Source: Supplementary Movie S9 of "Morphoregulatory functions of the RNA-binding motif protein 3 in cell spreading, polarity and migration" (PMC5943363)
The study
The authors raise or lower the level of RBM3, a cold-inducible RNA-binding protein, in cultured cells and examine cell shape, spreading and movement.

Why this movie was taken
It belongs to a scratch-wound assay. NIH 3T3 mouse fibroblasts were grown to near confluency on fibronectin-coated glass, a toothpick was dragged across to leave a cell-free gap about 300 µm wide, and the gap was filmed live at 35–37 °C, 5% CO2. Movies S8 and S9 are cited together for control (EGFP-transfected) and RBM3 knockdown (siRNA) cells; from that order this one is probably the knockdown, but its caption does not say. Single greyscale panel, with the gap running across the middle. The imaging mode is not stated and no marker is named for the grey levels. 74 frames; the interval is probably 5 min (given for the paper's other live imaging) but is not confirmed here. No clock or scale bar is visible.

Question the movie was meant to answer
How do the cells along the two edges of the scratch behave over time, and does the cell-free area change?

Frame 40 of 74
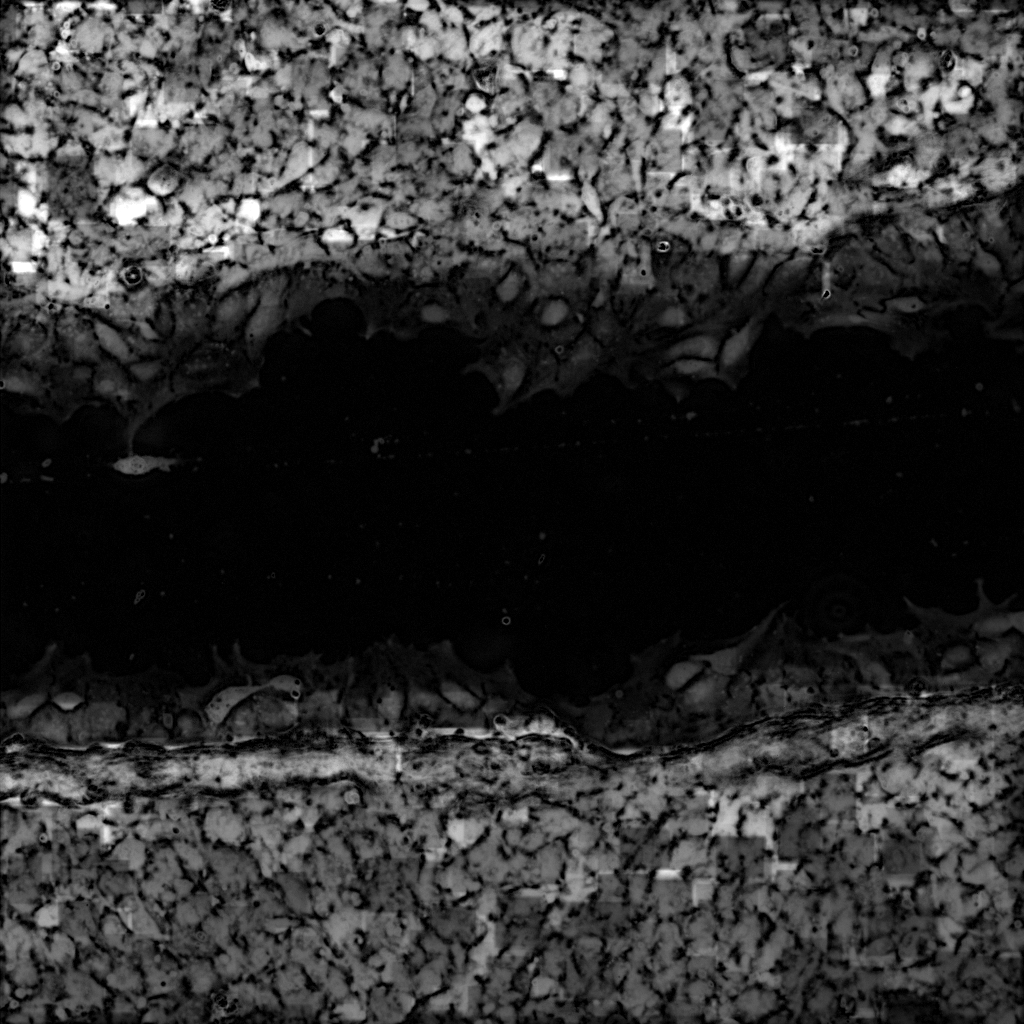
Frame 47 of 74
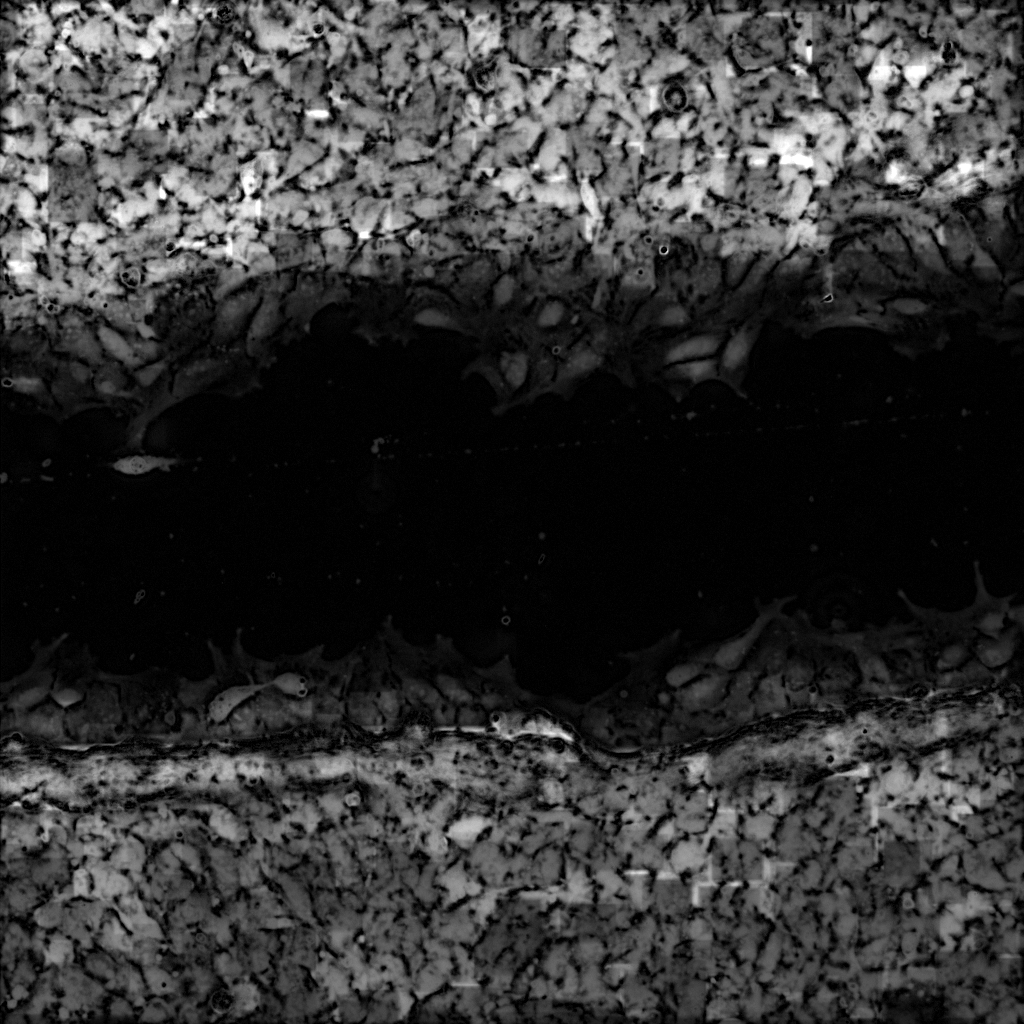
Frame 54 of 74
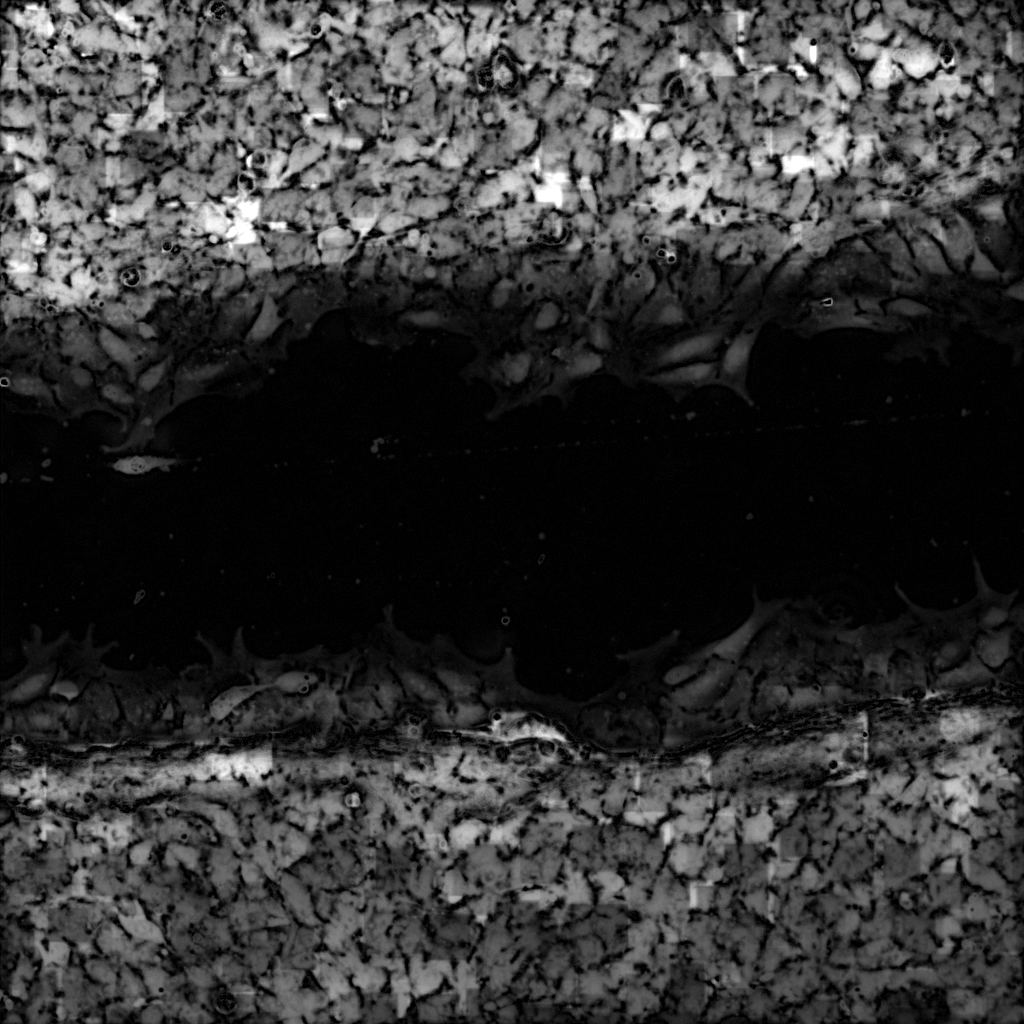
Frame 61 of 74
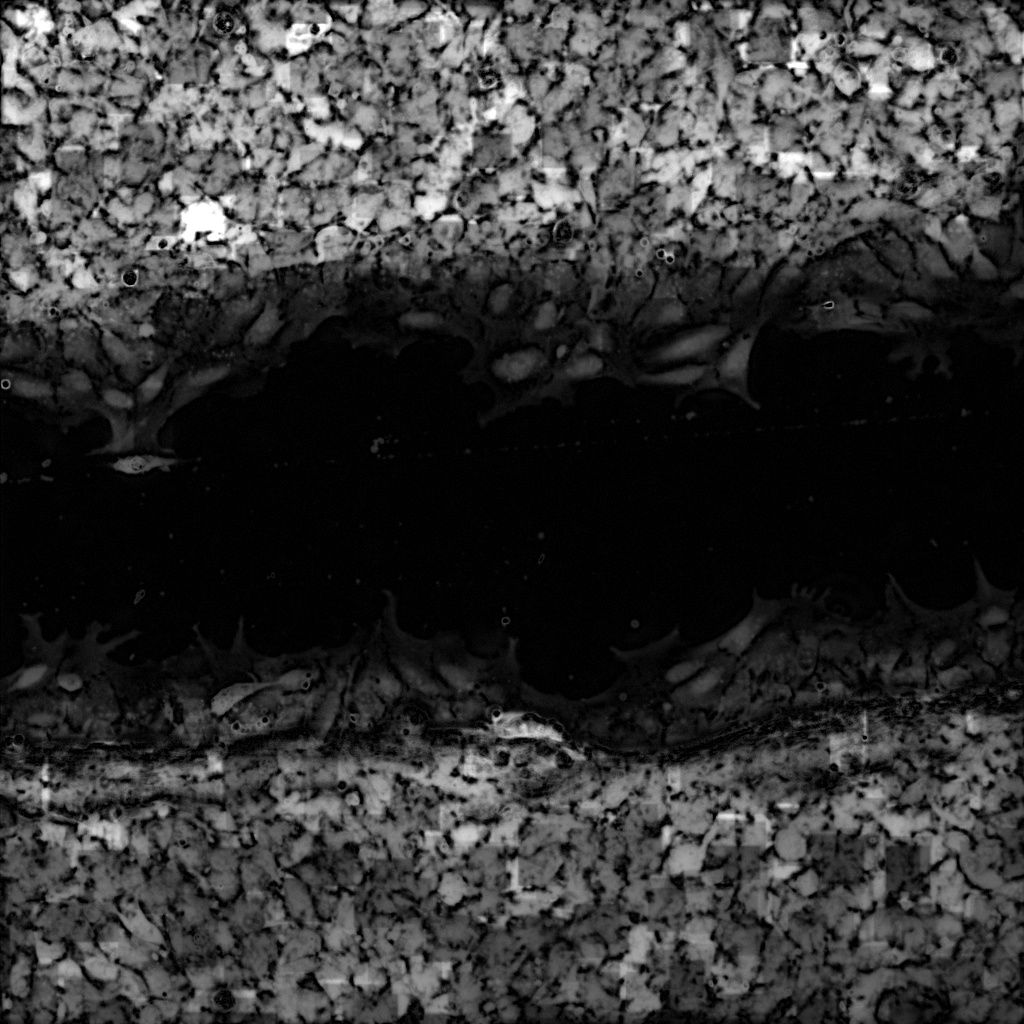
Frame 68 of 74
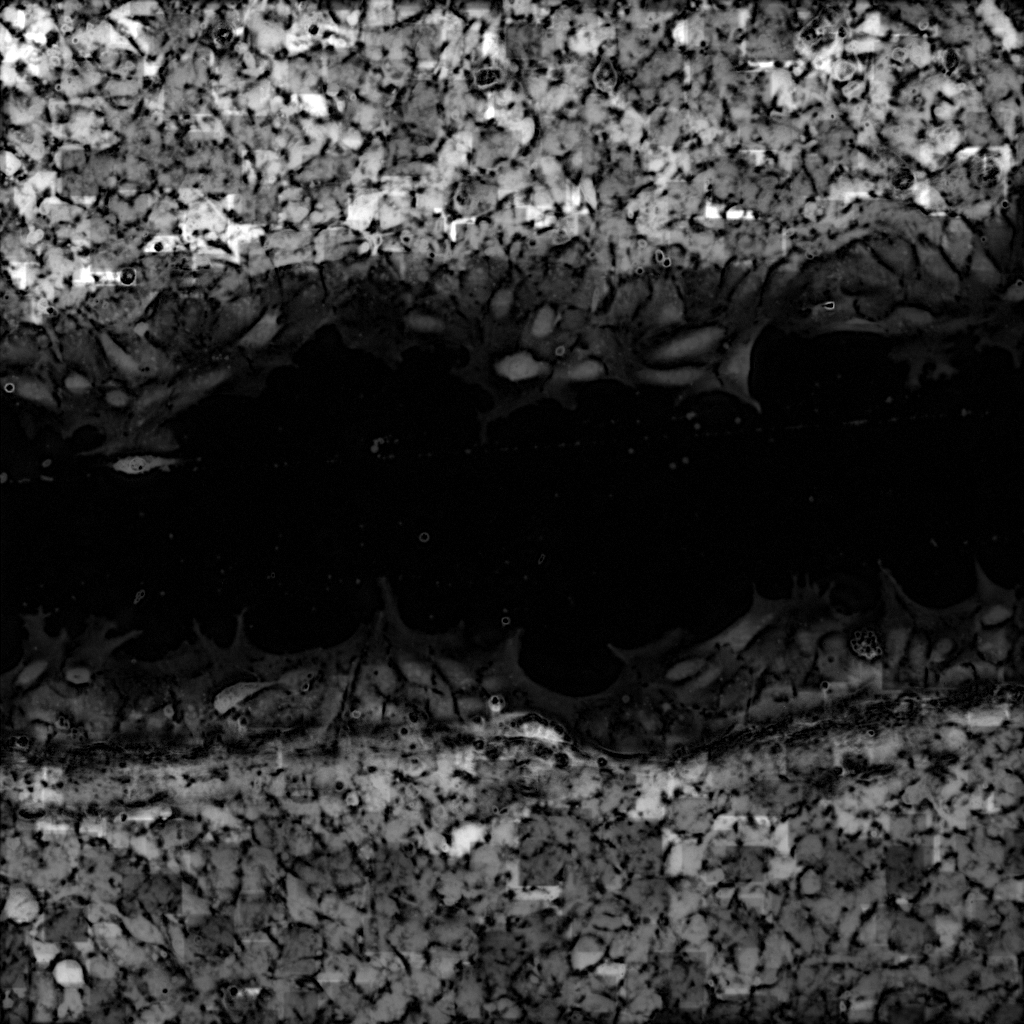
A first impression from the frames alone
Leaders stop at an immobile cell and convert forward growth into a shared T lying along its flank. Seen: one thin process meets the isolated cell end-on (about frames 34-36) and holds there for roughly 12 frames while thickening. By frame 51 its tip has turned sideways. A second leader then joins it, and by frames 61-63 the two form a broad-stalked T whose arms run along the flank without passing it, with a thin dark separation persisting. Known: fibroblasts can redirect protrusion on contact (contact inhibition of locomotion), and also follow grooves or matrix edges. Inference: the long delay between touch and diversion, and the symmetrical arms, suggest a barrier that redirects actin assembly rather than prompt collapse and retreat. The faint scrape line runs in the same direction, so cell contact and substrate guidance are confounded.

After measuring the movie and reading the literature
Wound-edge cells spread sideways beside a stranded cell
In one place in one movie, two cells entering a scratch stopped beside a stranded, unmoving cell and spread sideways into a T, but a scrape mark runs along the same place and wound-edge cells also broaden where no stranded cell exists, so the cause cannot be assigned.

The event is real but single: one stranded cell and two leaders in one movie. Its cause is untested. No tool here can separate cell contact from the scrape line, and my placebo test for the line was weak in the control movie and negative in this one.

Seen. In the RBM3-knockdown wound (condition named on supplement page 13), a thin process reaches a stationary lens-shaped cell by frame 34 and remains against it to about frame 46, thickening. From frame 47 its edge backs off a few pixels and it grows left. A second process joins at 53-58, the right arm follows, and by frame 61 there is a T. By frame 74 its foot is about 69 um long and very straight. Drift is below a pixel.

Three supports for a barrier fall away. The dark gap is largely optical, since the same fringe borders the cell before contact and one later part of the foot has none. The left arm passes the cell's end by about 35 px. The two arms form at different times.

Averaging early frames shows two dotted tracks along the scrape, with the stranded cell lying between them; the foot runs 4-8 px short of the upper one. That suggests guidance by residue, damaged coating or a groove. In control S8, one leader clearly and one weakly broaden at such lines without a stranded cell. Yet line dots exaggerate the S8 toe; once they are subtracted, early row widths taper, and a broad edge remains only later. Counting all upper-front tips, lasting feet occur in 9 of 51 tracks on the S8 lines and 9 of 106 off them. In S9 the figures are 3 of 11 near the upper track, two being this T, and 14 of 54 further away. Another S9 leader crosses the track without a T. Feet are therefore common at wound fronts and need no stranded cell; a special role for the line is possible, not shown.

I give line guidance about 45%, ordinary broadening about 25%, contact inhibition at the cell about 25%, and the long-lasting barrier about 5%.

The paper's Fig 4b outlines the T in its traces, but the passages read do not mention it. Deflection of fronts by edges (PMC3504005) and fibroblast guidance by grooves (PMC10709656) are known. What is left is one striking shape, of low interest.

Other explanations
(a) Ordinary broadening of stalled leaders between concave arcs, needing neither line nor cell (about 25%). For: 14 of 54 S9 tip tracks away from the tracks, and 9 of 106 in S8, have feet; flat edges lie 80-90 px off the line, and only 104 of 243 flat 60-px windows of the S9 upper front are in the T. Against: none of the off-line examples was seen to match its length and two-armed form; this was not measured.
(b) Contact inhibition of locomotion at the stranded cell (about 25%). For: touch, hold, a few-px withdrawal and turning all occur at the cell. Against: arm runs beyond the cell's end; similar broadening without a cell. Frames cannot resolve a quick collapse.
(c) The first reader's long-lasting barrier that redirects actin assembly (about 5%): no actin or adhesion marker, 1 event.
Combinations, above all (b) with the line, cannot be separated. Optical artefact explains the dark separation, not the T.

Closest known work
Nearest, PMC3504005 (opened): patterned silk edges slow cell sheets moving perpendicular to them and favour parallel movement. Same: a front deflected by lines. Differs: epithelium, made topography.
PMC10709656 (opened): Hs27 fibroblasts align and migrate along grooves. Same: fibroblast contact guidance. Differs: made grooves.
PMC7511357 (opened): HUVEC bridge small fibronectin gaps and often fail at 10-16 um. Same: protrusion at matrix discontinuities. Differs: patterned gaps.
PMC2927909 (opened): contact inhibition review; collision, collapse, change of direction. Same: turn after contact. Differs: no T, no line.
PMC12731330 (opened): review stating that scratching may damage or remove matrix; makes a damaged line plausible.
PMC3773336 (abstract only): micropatterned collision assay.
Left as new: only the particular shape, a two-leader T beside a stranded cell, seen once.

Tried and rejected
Strong claim that a control leader forms the same foot on a line: narrowed after dot subtraction. Line-specific feet in S9: not found (3 of 11 against 14 of 54). S8 feet near the faint third row (y=165-173): 3 of 28 tracks, left out of both groups because the row is faint and near a possible 8-px compression step. S8 flat-edge histogram: not used as proof; at y=180-185 3.0% of 29-px windows are flat but only 0.1% of 43-px windows. Flatness as unique to the T: rejected. Dark gap as physical separation: rejected. Drift, repeated frames, brightness steps as causes in S9: rejected. Fig 4c as source of the interval: not used.

